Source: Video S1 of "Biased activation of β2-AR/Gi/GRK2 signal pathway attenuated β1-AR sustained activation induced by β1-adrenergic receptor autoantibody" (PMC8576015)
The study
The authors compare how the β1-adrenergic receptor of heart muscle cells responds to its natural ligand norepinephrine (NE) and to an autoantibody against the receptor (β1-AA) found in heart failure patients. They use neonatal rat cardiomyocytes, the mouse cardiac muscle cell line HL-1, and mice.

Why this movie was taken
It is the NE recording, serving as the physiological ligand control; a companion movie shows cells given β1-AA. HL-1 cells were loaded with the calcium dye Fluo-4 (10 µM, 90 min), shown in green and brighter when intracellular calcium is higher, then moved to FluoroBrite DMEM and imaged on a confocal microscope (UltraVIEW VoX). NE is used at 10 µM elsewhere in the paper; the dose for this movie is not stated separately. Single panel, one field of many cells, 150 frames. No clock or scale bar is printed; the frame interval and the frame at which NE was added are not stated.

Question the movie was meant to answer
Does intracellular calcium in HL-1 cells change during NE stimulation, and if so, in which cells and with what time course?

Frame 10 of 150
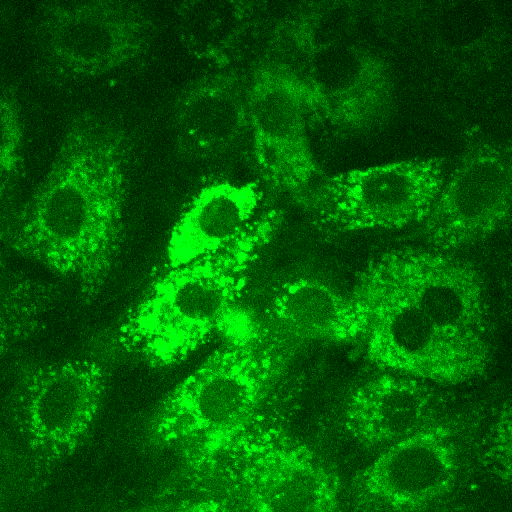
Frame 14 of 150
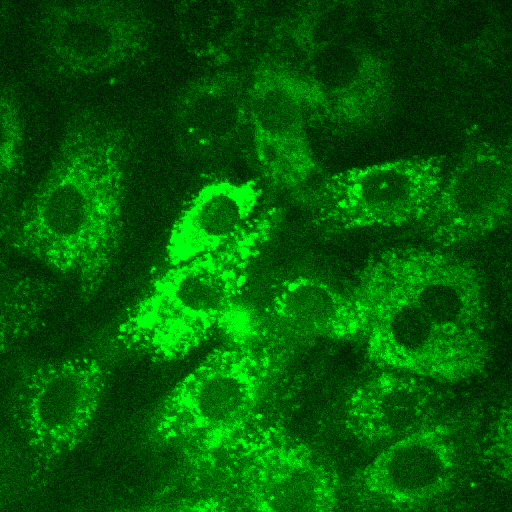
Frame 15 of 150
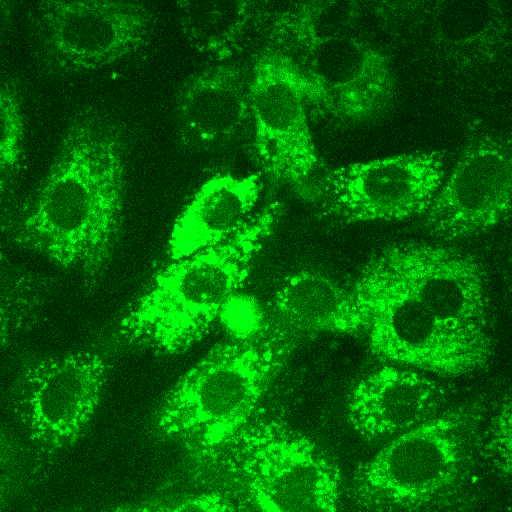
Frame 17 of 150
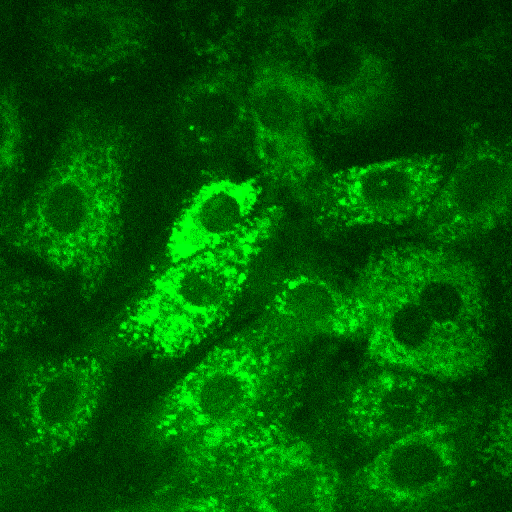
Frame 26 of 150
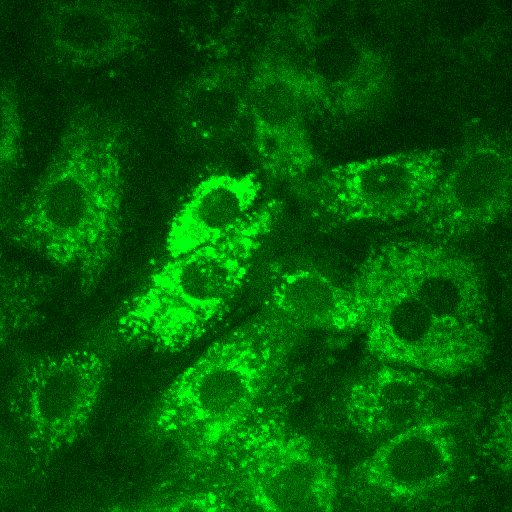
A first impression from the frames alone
One cell recoils and stays short without a detectable Fluo-4 rise, before the probable NE addition. Frames: the tip begins to creep by frame 7, recoils mainly by frames 9 to 10, by about one nuclear diameter in all, then shortens slowly until about frame 26 and never re-extends. The neighbours hold their shape and the cell's nuclear Fluo-4 does not brighten. Knowledge: a cardiomyocyte beat follows a calcium rise and relaxes. Inference: a fast recoil followed by a slow phase fits adhesion failure under existing tension, or calcium-independent Rho-kinase contraction. It also shows that cells in this preparation can change shape with no link to the agonist. Saturated cytoplasm and the unknown frame interval limit the calcium claim.

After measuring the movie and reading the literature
A heart-line cell snaps back at one end
In this control movie one heart-derived cell out of nine tracked abruptly lets go at one pointed end and shortens for good, with no dye brightening seen beforehand, which looks like the ordinary release of a stretched cell tail.

The shape change is real, but it is one event in 1 of 9 tracked cells and 1 of 2 movies. The pointed end of the lower bright cell creeps a few pixels, lets go between frames 7 and 8, and shortens by about one nuclear diameter without re-extending: 154 px at frame 1, 145 at frame 7, 125 at frame 8, 105 at frame 14, 101 at frame 26. After drift correction, 7 of 8 other cells moved 0.9 px or less by frame 14, so drift or focus cannot explain it.

Two parts of the description need correcting. The neighbours did not all stay still: the bright partner was dragged by 2 to 5 px. And the tip follows a single decaying curve, time constant about 1.9 frames, with no supported slow phase, although the nucleus creeps about 5 px further.

Movement is largest near the tip, 29 px, and falls to 4-5 px at the far end and left bump. A dim tail beyond the tip slides and has gone by frame 8. This is what release of one attached end under tension should look like. Cause is untested: there is no adhesion marker, inhibitor or vehicle control, and the early creep, late nuclear creep and dragged partner would also fit active contraction.

The calcium claim holds only narrowly. The nuclear signal is 0.96-0.98 of its baseline in frames 7-11, so no rise accompanies the recoil. It later sits 5-15% above four other nuclei, mainly because those four fall while it does not; a fifth does not fall either. Cytoplasm is saturated. Matching frames 15-16 to the two-point spike in Fig. 1C suggests about 5 s per frame, so a beat-length transient would be missed. At that inferred rate the recoil lasts tens of seconds, which with its permanence argues against a beat.

It precedes the frame 15-16 step, but the addition frame is not stated, so independence from norepinephrine is inferred. The β1-AA movie shows no comparable event. I found no mention of it in the text, figures and supplements read.

Abrupt, apparently passive tail release is already described and modelled. What remains is an ordinary example in one HL-1 cell, and a caution: frames 15-16 carry a 3.5-4.5 px field-wide image shift, so whole-field calcium traces from this movie need care.

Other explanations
1. Active actomyosin (Rho-kinase) contraction driving the release: 10%. For: creep before release, nuclear creep to f26, partner pulled along. Against: displacement concentrated at one end, deceleration from the first step, little later tip movement. Pre-existing tension is itself actomyosin, so the two overlap.

2. Brief calcium spike triggering contraction or release: 5%. For: 4-5 s sampling (inferred) and saturation could hide it. Against: nuclear signal 0.96-0.98 of baseline in f7-11, no relaxation. The readout does register the f15-16 step (1.15), but that step includes an image shift, so it proves sensitivity to brightness, not to calcium.

3. Light, dye (10 µM, 90 min) or medium-change damage: 5%, or a contributor. For: among the brightest cells, early in the recording. Against: the equally bright partner does not recoil, and the cell stays intact to f150.

4. Norepinephrine effect: 2%. It precedes the f15-16 step, but the addition frame is not stated.

5. Drift, focus or splice artefact: under 1%. 7 of 8 other cells stay within 0.9 px after registration.

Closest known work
Nearest opened: PMC10881163. It states that in mesenchymal cells tail retraction 'appears rather abrupt and often appears to happen rather passively due to the release of adhesions'. Same behaviour; different cell type, no calcium dye. What is left as new is only that it is seen in one HL-1 cell with Fluo-4 loaded.

PMC3523968 (opened): model in which the rear detaches once tail stress passes a critical value and then moves forward. Same mechanism; theory only.

PMC10659987 (opened): Fluo-4 and related dyes impair cardiomyocyte contraction with dose. Relevant to dye loading; no retraction.

PMC6863396 (abstract only): rear retraction through RhoA-ROCK1/PKN2. Supports rival 1; 3D matrix, other cells.

No HL-1 tail recoil report surfaced in the ten searches; absence is weak evidence because searches cover titles and abstracts only.

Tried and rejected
Drift as cause: rejected. Two-phase tip recoil: second exponential did not help. 'All neighbours hold shape': narrowed, the partner was dragged 2-5 px. Post-recoil calcium rise: weakened, mainly controls falling. First nucleus tracker drifted off the other nuclei, replaced by flow tracking. Thresholded nuclear area and shape leaked, not used. Checks returned nothing; replaced by checks. Companion frame 12 outlier: read as a matching failure.

